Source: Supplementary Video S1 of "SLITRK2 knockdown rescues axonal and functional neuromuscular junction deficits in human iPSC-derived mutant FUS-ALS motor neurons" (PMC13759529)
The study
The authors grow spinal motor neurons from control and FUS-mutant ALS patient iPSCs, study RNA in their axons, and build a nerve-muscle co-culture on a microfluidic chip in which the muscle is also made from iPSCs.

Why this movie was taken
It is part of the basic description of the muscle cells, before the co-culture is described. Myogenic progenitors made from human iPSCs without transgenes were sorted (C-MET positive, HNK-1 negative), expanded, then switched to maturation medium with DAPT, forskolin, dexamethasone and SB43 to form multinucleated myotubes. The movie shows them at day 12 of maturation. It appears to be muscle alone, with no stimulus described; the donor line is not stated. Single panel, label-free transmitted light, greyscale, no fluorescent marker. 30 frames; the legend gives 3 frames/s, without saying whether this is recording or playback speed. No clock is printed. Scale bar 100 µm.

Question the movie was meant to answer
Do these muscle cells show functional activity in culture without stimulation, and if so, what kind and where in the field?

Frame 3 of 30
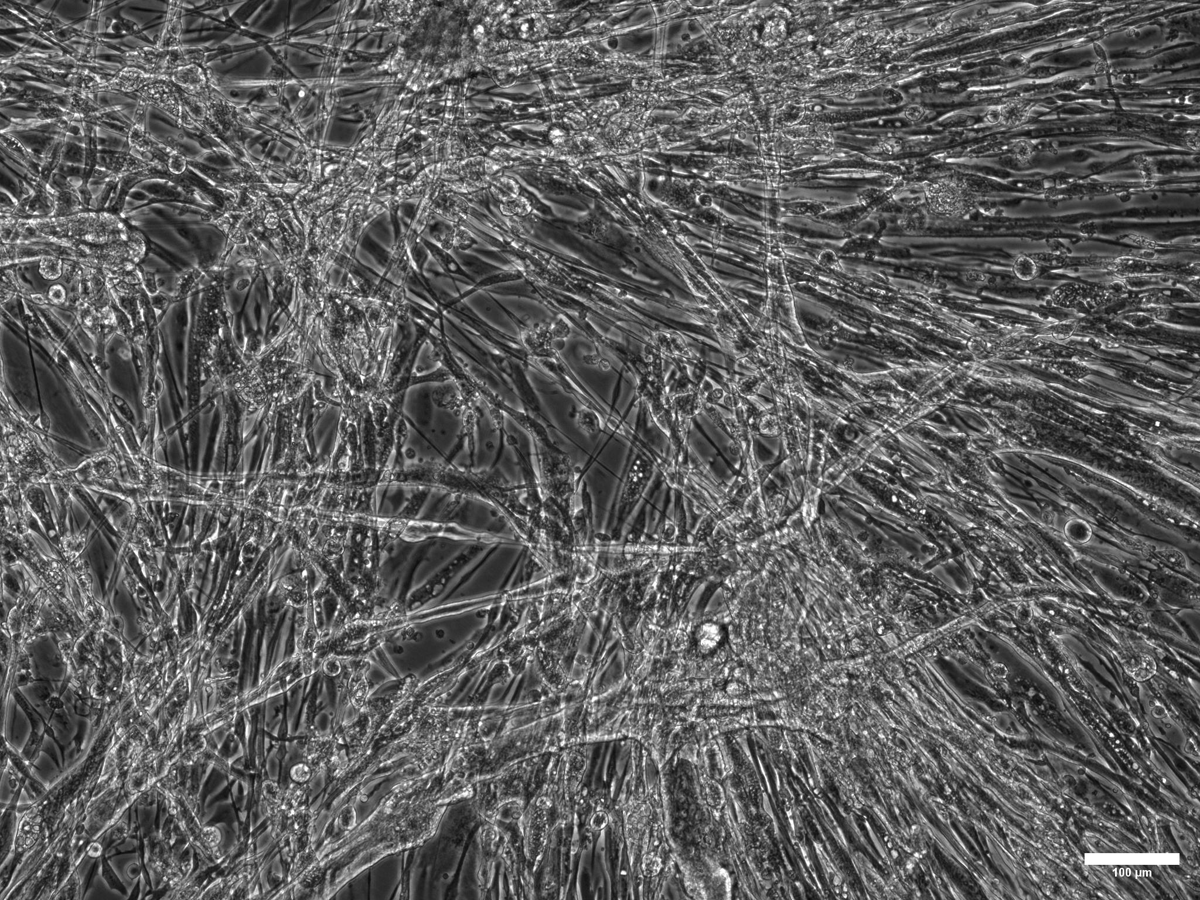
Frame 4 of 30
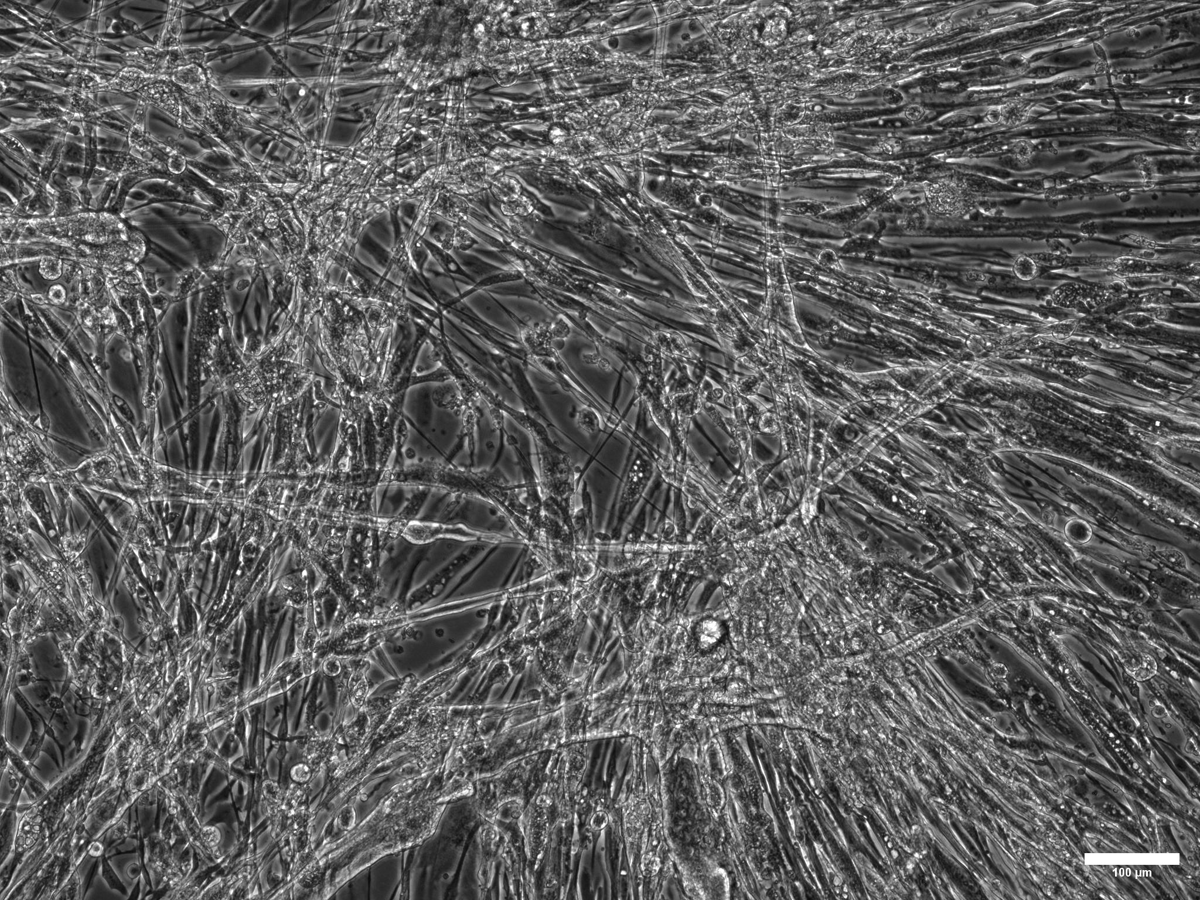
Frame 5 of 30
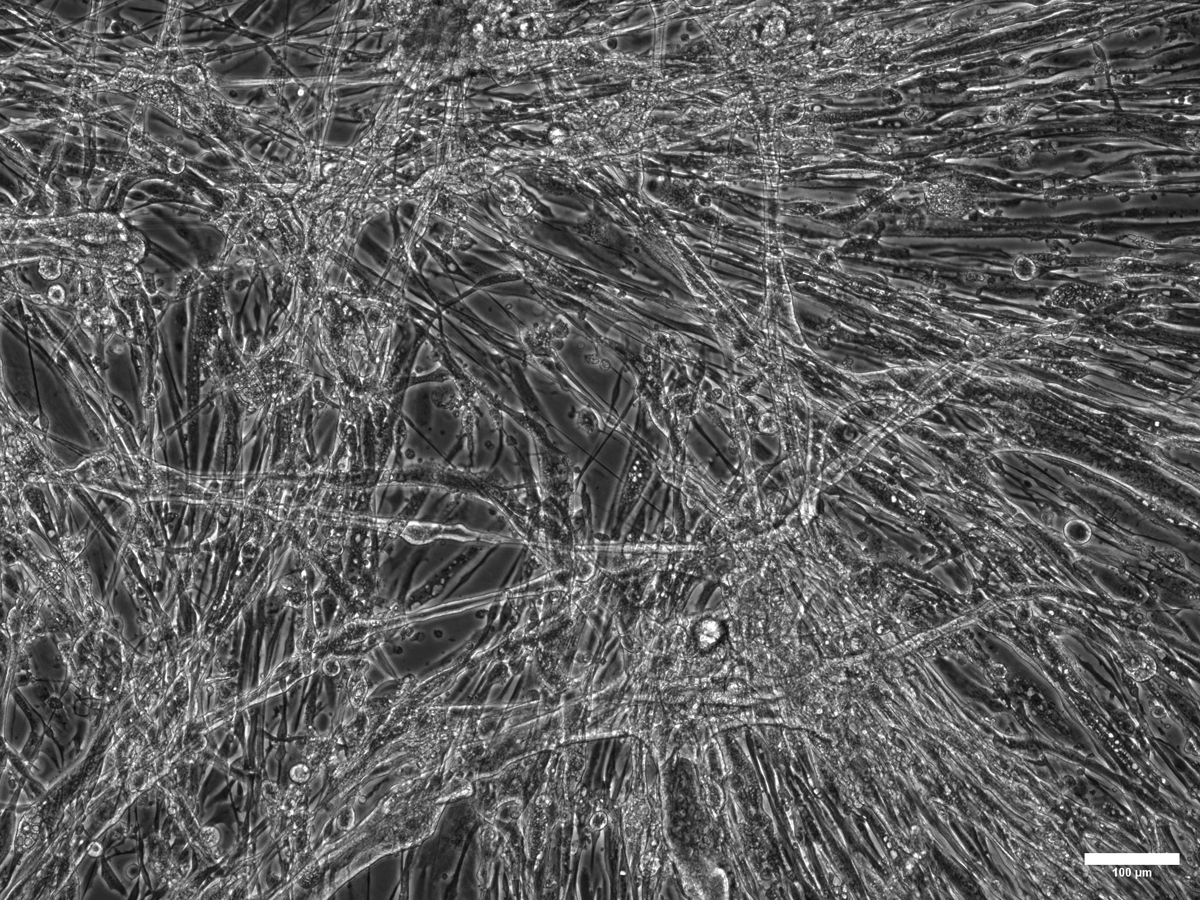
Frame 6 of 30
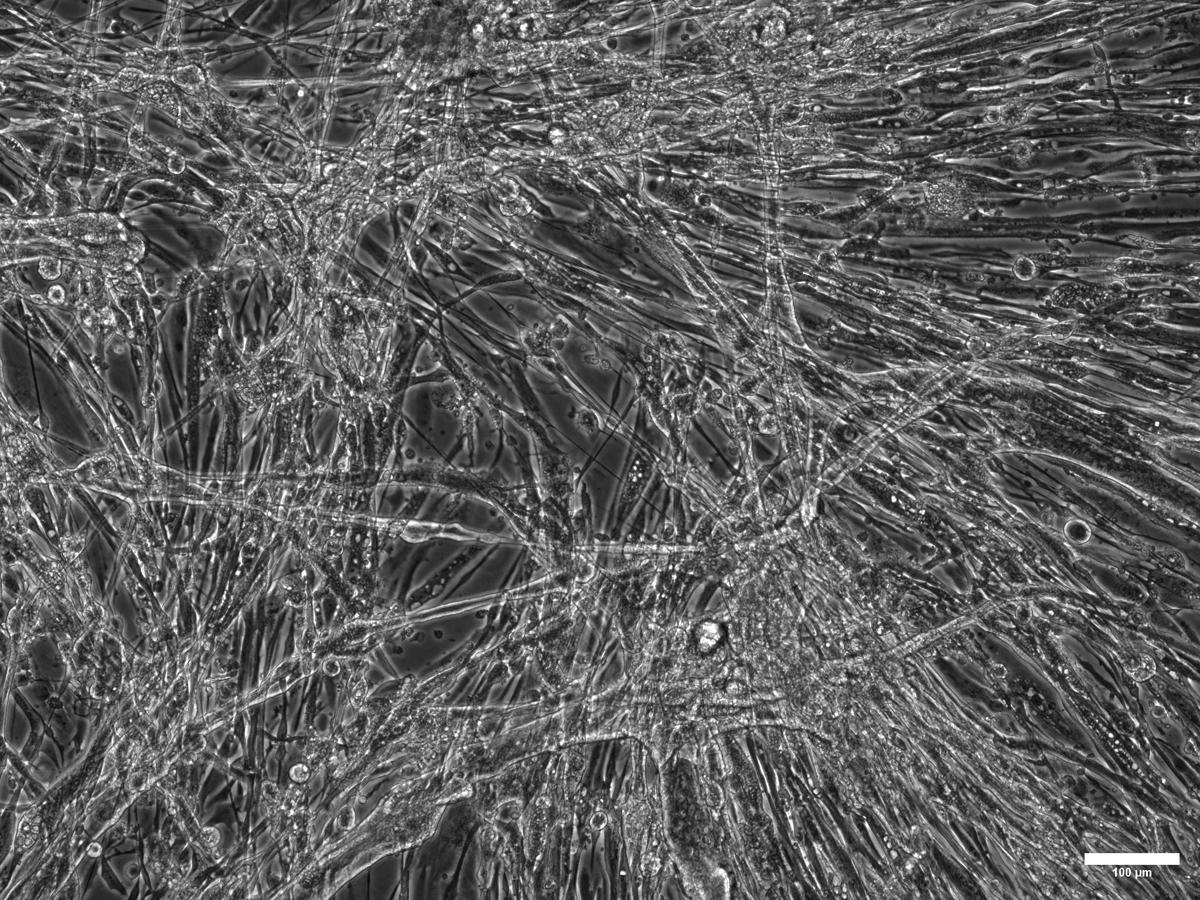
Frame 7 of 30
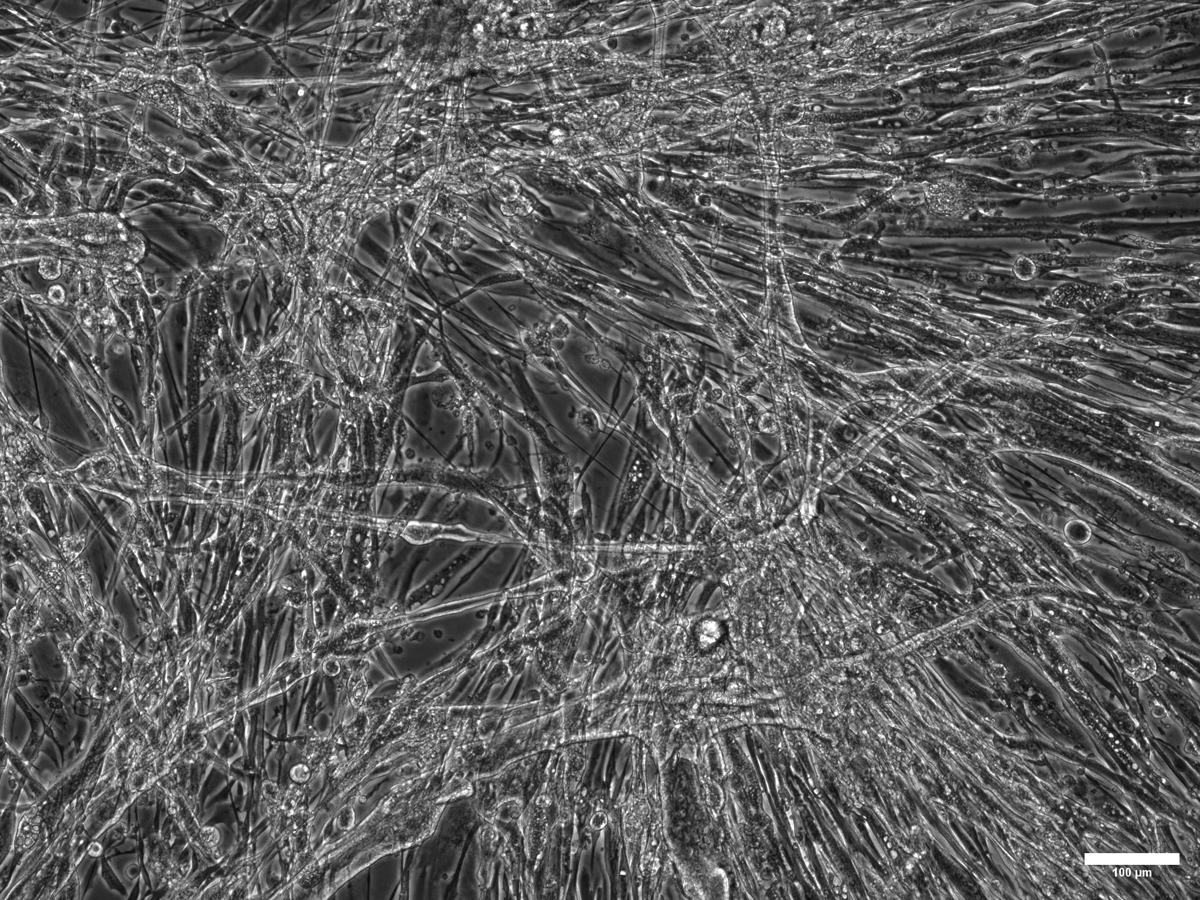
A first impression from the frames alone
Swelling slims and slides away from the junction, as if it were a soft link between two pulling ends. Frames: at frames 3, 21 and 24-25 the swelling is drawn thin and slides outward (up to about 9 µm at frame 24), then rounds up at rest. Its displacement at frame 24 is nearly twice that of the round body, and it moves away from the junction while the body moves toward the lower border. Inference: a segment that actively shortened should thicken, so the swelling is probably being stretched passively while the tube's outer part shortens. This would be a second, time-locked contractile element rather than force from the lower border alone. The swelling may be a poorly organised or slack segment, for example a nuclear cluster, retraction bulb or recent fusion site.

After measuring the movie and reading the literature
Swelling on twitching muscle tube shortens, not stretches
On one cultured human muscle tube, a swelling slides up to about 8 µm away from a junction in step with the main twitches, and its image becomes shorter rather than longer while the part on the junction side lengthens, which speaks against a passively stretched soft link; whether it contracts actively is untested.

Active contraction of the swelling could not be tested: there is no sarcomere or calcium label, no cut, no second movie, and only one tube was measured. What follows is about motion in a flat image.

The tube enters the main junction from the left and carries a rounded swelling. The first reader saw it thin and slide outward, and took it for a soft link pulled between two contracting ends. The slide is real. It occurs in 6 of 6 twitches (frames 3, 6, 8, 18, 21, 24-25), reaching 7-8 µm at frame 24, far above the rest scatter. In the three large twitches it is 1.6-1.9 times the motion of the round body, in step with it; at frame 8 it is only 0.94 times. The thinning is mostly the lobe leaving the column one looks at: its own crest narrows by only about 6%.

The soft-link reading does not hold up. The distance across the swelling and neck shortens in 6 of 6 twitches, by 1.5-8%. A separate affine fit to the lobe, which recovered known synthetic strains, shows shortening in 5 of 6, by 11-12% in the large twitches and nothing measurable at frame 18. The outer tube just beyond shows no shortening in 7 of 7 event frames, and the stretched part is the segment between swelling and junction, lengthening in 6 of 6. The whole span is constant to 0.4%. What survives is the idea of a second, time-locked source of force: the lower border alone would not push the swelling away from the junction. That source is inferred.

Several measurements limit the alternative. The lobe shrinks across its width too, and its area falls 10-14%, so tilt or out-of-plane change is likely. The upper rim is almost still while the lower rim slides 5-7 px, so two strands may overlap. Point tracking puts most of the gradient at the lobe's tip, with near-translation behind it. One inner-tube fit, at frame 24, failed to show lengthening. I put 0.8 on the swelling not being the stretched element, but only 0.45 on it actively shortening.

The source paper says only that the myotubes contract spontaneously; its supplements add a legend. Series arrangements of shortening and stretched segments are known in stimulated C2C12 myotubes (PMC4726327). This adds one unlabelled case. Fast confocal imaging of a Z-disc label through the swelling would decide it.

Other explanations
1. Passive soft link stretched while the outer tube shortens (first reader). For: outward slide; about 6% crest narrowing. Against: lobe image shortens in 5 of 6 twitches, outer tube 345-392 unchanged in 7 of 7 event frames; only 355→tip shortens, 0.5-2.4%. Tube left of x = 200 not tracked. About 0.1.
2. Moving strand carrying the lobe slides along a nearly fixed strand, drawn by force elsewhere. For: upper/lower rim shear; near-translation of the rim from x = 412 to 436. Against: affine lobe shortening. About 0.25.
3. Tilt, roll or focus change. For: the lobe shrinks in both axes; its texture loses sharpness. Against: quiet regions unchanged; graded with twitch size; neighbouring segment lengthens. About 0.15.
4. Drag by the lower border alone or by an unseen attached neighbour. Lower border alone: wrong axial direction. Neighbour: not excluded. About 0.05.
5. Drift or file artefact: rejected.

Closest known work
PMC4726327 (opened by passages), nearest: in electrically stimulated C2C12 myotubes, sarcomeric lesions stretch passively while neighbouring sarcomeres shorten (lesions from 23 cells); attached myotubes do not shorten along their whole length. Same: shortening and stretched segments in series in an attached myotube. Differs: sarcomere scale, labelled, evoked, mouse. Left as new: only that, on one spontaneously twitching human iPSC myotube, a visible swelling lies on the shortening side at a scale of tens of µm.
PMC10427763 (opened by passages): PIV displacement of single optogenetic myotubes; no segment strain in the passages read.
PMC7351515 (not opened, abstract): model of lengthened parts in isometric whole muscle.
PMC4672046, PMC7712960 (not opened): human stem-cell-derived skeletal myotubes; the PMC4672046 abstract reports spontaneous contraction.

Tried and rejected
Drift/splice artefact. Single-template tracking at frame 24, unreliable (r 0.59); replaced by tracking in order of amplitude with a return check. Automatic upper outline beyond x = 436 jumps edges, so areas cover x ≤ 440 only. Lag: unresolved, peaks fall in the same frame and the true interval is unknown. Affine fits of the shoulder box and of the inner tube at frame 24 are unstable and not used as support. Literature searches found nothing closer than PMC4726327.

